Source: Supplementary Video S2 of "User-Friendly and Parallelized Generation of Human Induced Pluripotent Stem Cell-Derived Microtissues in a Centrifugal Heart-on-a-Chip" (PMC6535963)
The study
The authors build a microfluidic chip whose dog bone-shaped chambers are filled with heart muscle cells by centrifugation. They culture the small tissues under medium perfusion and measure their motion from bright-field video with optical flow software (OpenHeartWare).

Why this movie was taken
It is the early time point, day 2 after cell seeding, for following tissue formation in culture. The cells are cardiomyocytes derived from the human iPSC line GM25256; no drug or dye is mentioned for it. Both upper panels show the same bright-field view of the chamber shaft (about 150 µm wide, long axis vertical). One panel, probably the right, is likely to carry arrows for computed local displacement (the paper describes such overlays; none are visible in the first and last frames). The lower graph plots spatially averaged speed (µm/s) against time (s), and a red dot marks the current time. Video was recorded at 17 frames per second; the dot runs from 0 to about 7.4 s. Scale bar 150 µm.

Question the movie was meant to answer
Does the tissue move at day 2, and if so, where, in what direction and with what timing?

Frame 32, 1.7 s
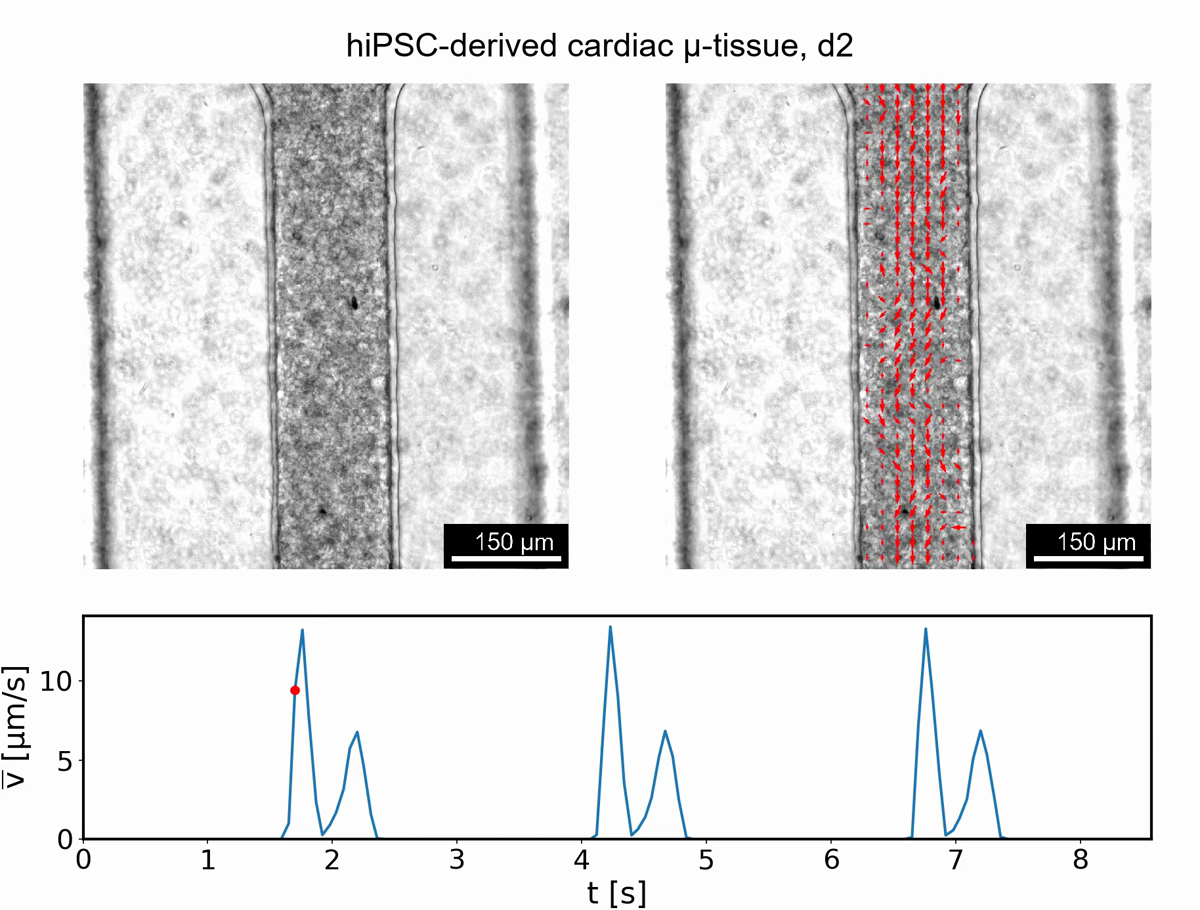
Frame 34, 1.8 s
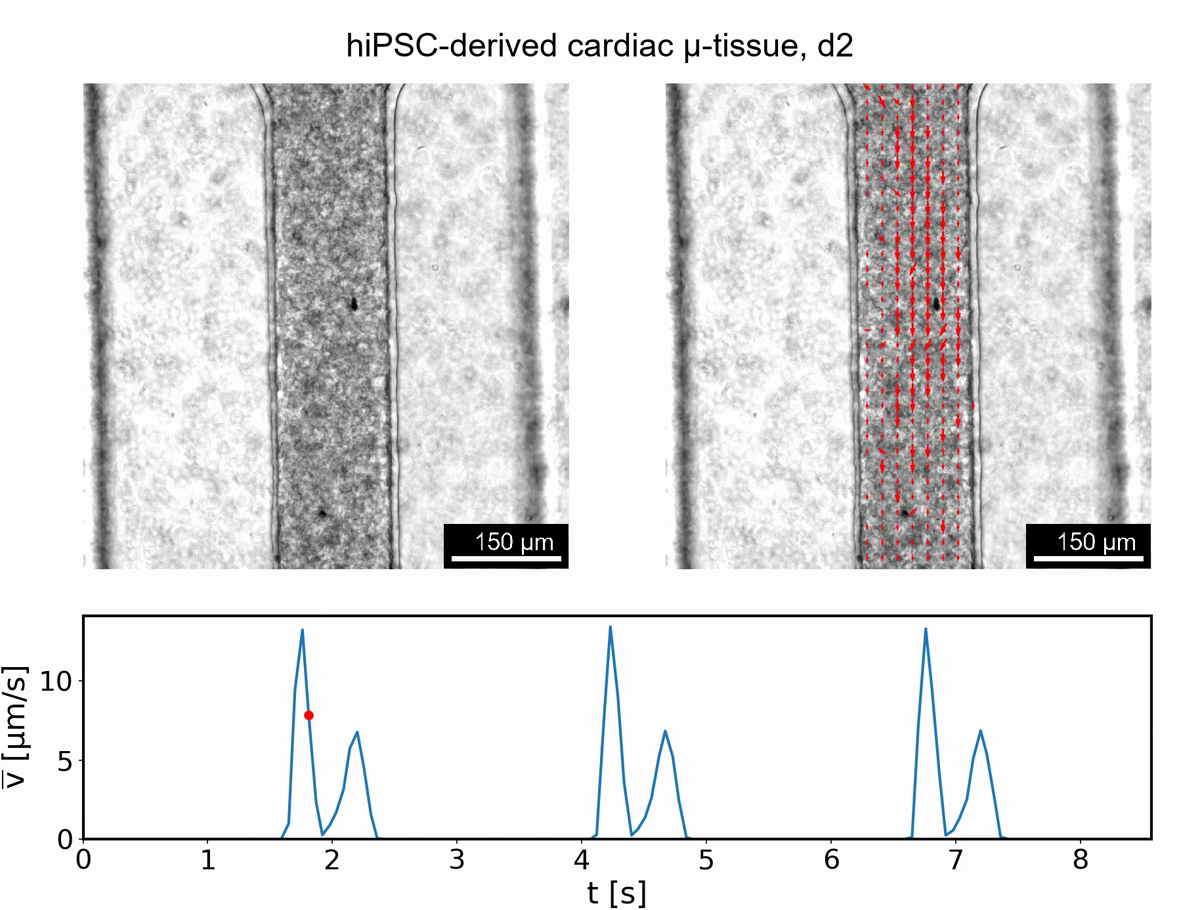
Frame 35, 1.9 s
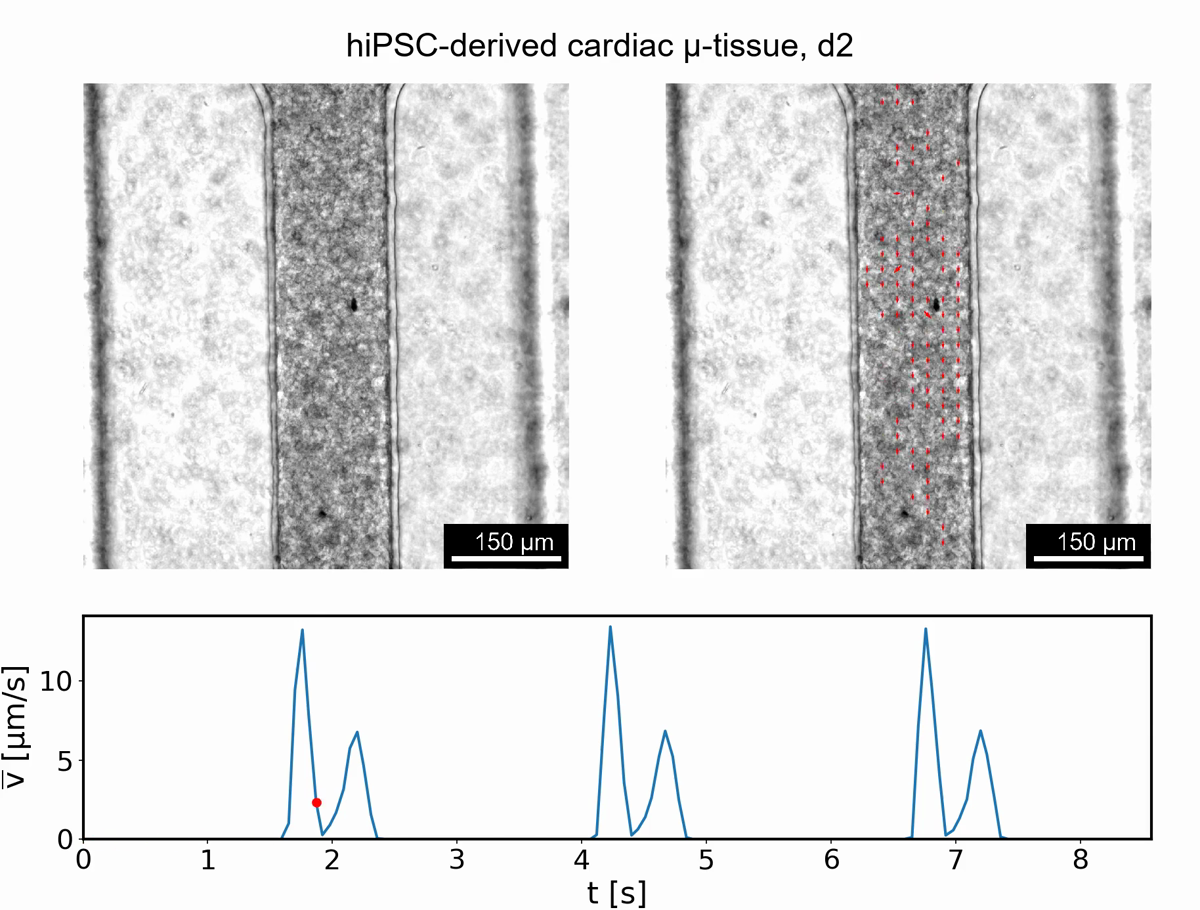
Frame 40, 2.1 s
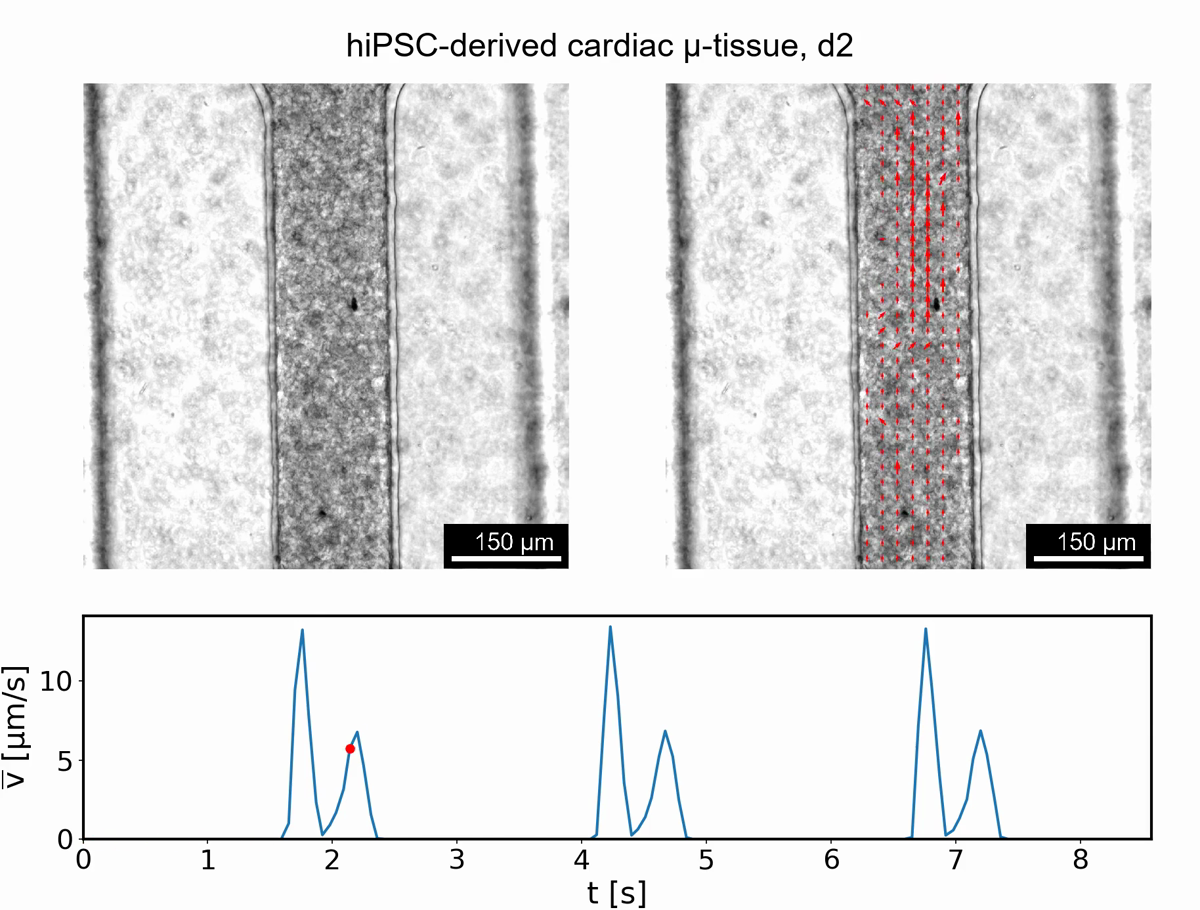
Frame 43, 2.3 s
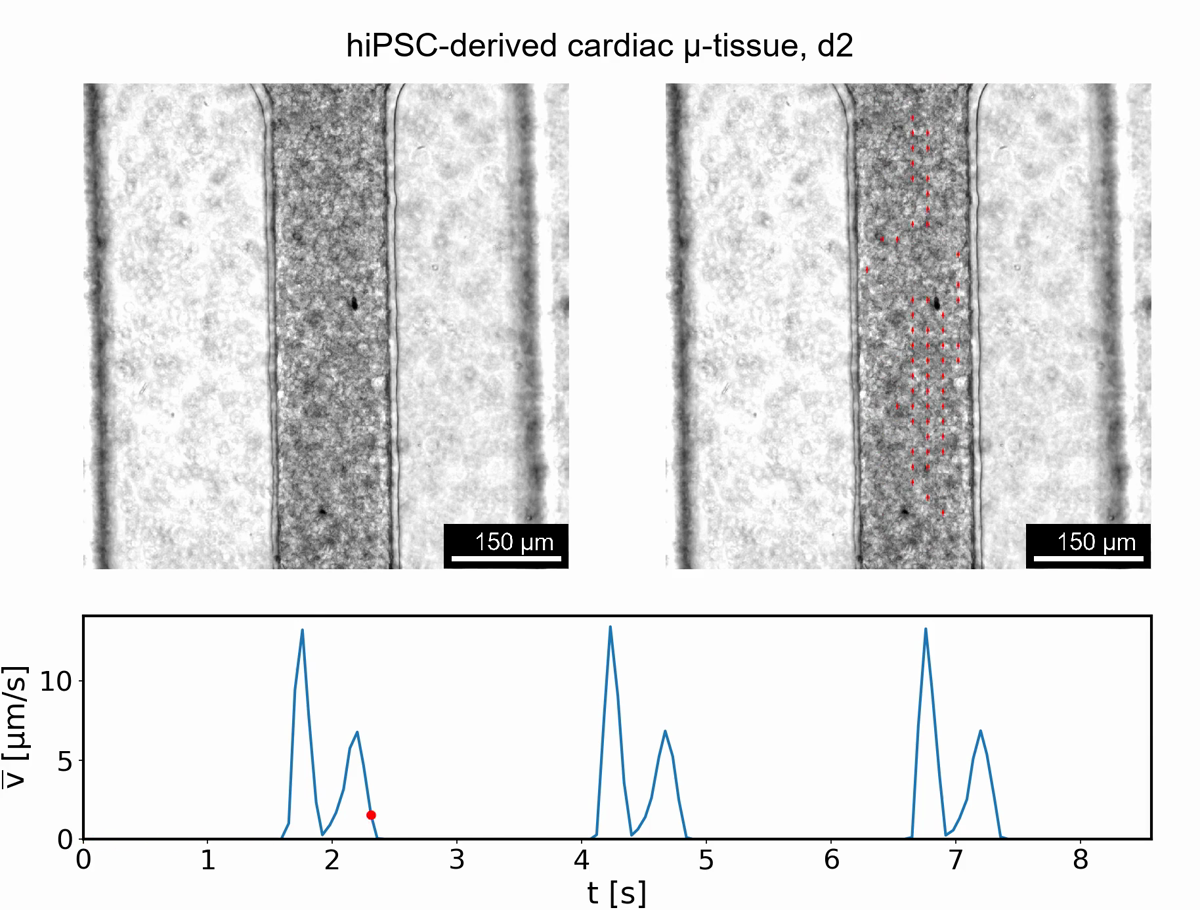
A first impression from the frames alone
Shortening and stretched zones coexist while all core cells move one way. Seen: all core cells move away from the widening end, but unequally. The notes give about 3.3 µm in the upper core, 1.8 µm just past mid-shaft and 2.4 µm farther on, with the widening end also moving less than the upper core. Inference: upper-to-middle tissue shortens while tissue beyond it and next to the widening end is stretched. Some tissue would therefore be pulled by stronger, earlier or better-anchored neighbours. Mean speed alone cannot reveal this, so a fast-moving region may be contributing little shortening.

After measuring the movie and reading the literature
Beating tissue shortens and stretches in neighbouring segments
In one two-day-old strip of beating human heart cells, the core slides the same way in each of three beats but by unequal amounts, so some segments shorten by about half a percent while neighbouring ones lengthen by a similar amount; why is not known.

What could not be tested comes first: this movie has no calcium, force or depth information and does not show both ends of the 1 mm shaft. Why segments behave differently is therefore open.

A strip of human heart muscle cells fills the shaft of a dog bone-shaped chamber and beats three times on day 2. The first reader saw the core slide away from the widening end by unequal amounts and inferred that some segments shorten while others are stretched.

The unequal sliding is real in 3 of 3 beats of this one tissue. Peak displacement is about 2.25 µm beside the widening end, 2.85 µm in the upper core, 1.6 µm at 436 µm down, 2.15 µm farther on and 1.86 µm at the far end. The background is static, an artificial uniform shift is recovered as uniform, and a second tracker gives the same curve. The gradients amount to -0.7% to +0.65%, averaging -0.06%: the visible tissue hardly changes total length while its segments trade length.

Several measurements temper this. Wall-side tissue moves far less and lacks the dip, so part of the pattern is shear across the shaft. Coarse texture gives lower and differently shaped values. Two dark specks, at 296 and 580 µm, move almost equally (about 2.5 and 2.6 µm), and the lower one moves more than its surroundings, so depth or local differences of a few tenths of a micrometre exist. The stretch beside the widening end is the weaker of the two. In favour of true in-plane strain, tissue tends to narrow where it lengthens, r about -0.7 by rows but only -0.5 over the whole grid.

The slow segment rises about 20 ms and relaxes 44-51 ms after the upper core in 3 of 3 beats, less than one frame and by interpolation. That suits a late or dragged segment, but uneven wall attachment could do the same.

Non-monotonic displacement also appears in 3 of 3 other human recordings tracked, but by the paper's descriptions these four recordings come from about two tissues, and one-way motion does not repeat: day 7 moves in both directions. I claim nothing for rat or drug-treated tissue, which were not tracked.

The source paper plots mean speed for this movie and a speed map for a day-6 recording, but I found no strain. MicroBundleCompute, which I opened, already reports heterogeneous strain and a region of extension in cardiac microbundles. What remains new is one measured instance in this chip at day 2.

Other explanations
1) Uneven wall adhesion or drag: a tethered segment moves less without being weaker. For: strong transverse profile (centre up to 3.2 µm, edges about 0.6-1.4 µm) and a flatter profile at the slow zone. Against: the tissue beyond the dip still moves more, so something must pull it. About 0.35; may act together with the main explanation.
2) Depth mixing in wide-field images of a 100 µm high chamber. For: speck versus neighbours, and the coarse band differs. Against: the 436 µm dip is in all bands, strains show some area coupling, time courses are not strictly proportional. About 0.17 as main cause; probably affects magnitudes.
3) Noise, drift, compression or focus change: repeatability, static background and the synthetic shift argue against it. About 0.03.

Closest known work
Nearest, opened: PMC10965069 (MicroBundleCompute, 2024). Bright-field optical flow in cardiac microbundles; heterogeneous subdomain strains, peaks at different frames, and one microbundle with positive (extension) strain at its centre (Fig 7), linked to necking; argues that lumped metrics hide this. Same: extension and contraction zones read from bright-field motion. Differs: microbundle platforms, not a centrifuged dog bone chamber. Left as new: only this instance, at day 2 in this chip, with its positions and size.
PMC13492994 (2026; opened in passages): strain, synchrony and heterogeneity metrics over 670 microbundles.
PMC9911700 and PMC10716988 (abstract openings only): local contraction in fibroblast microtissues; early shortening then rebound stretch in dyssynchronous ventricles.

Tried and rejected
The wide-window pass mis-tracked its first and last bands at the image edge; re-cropped. Checks returned no result (presumably time-out); repeated faster. Thresholded speck centroids gave 1.76 µm at 296 µm and 3.02 µm at 580 µm, against the claimed ordering; intensities were clipped, and small-window tracking gave 2.5-2.6 and 2.6-2.7 µm, nearly equal, still not showing the upper-to-lower difference. First peak choice for S7 was inconsistent between beats; replaced by an RMS criterion. Onset order at frame 33 may reflect video block skipping and is not relied on. Some source passages were read before measuring. Not run: transverse strain in other movies, tracking of S4 and S6.

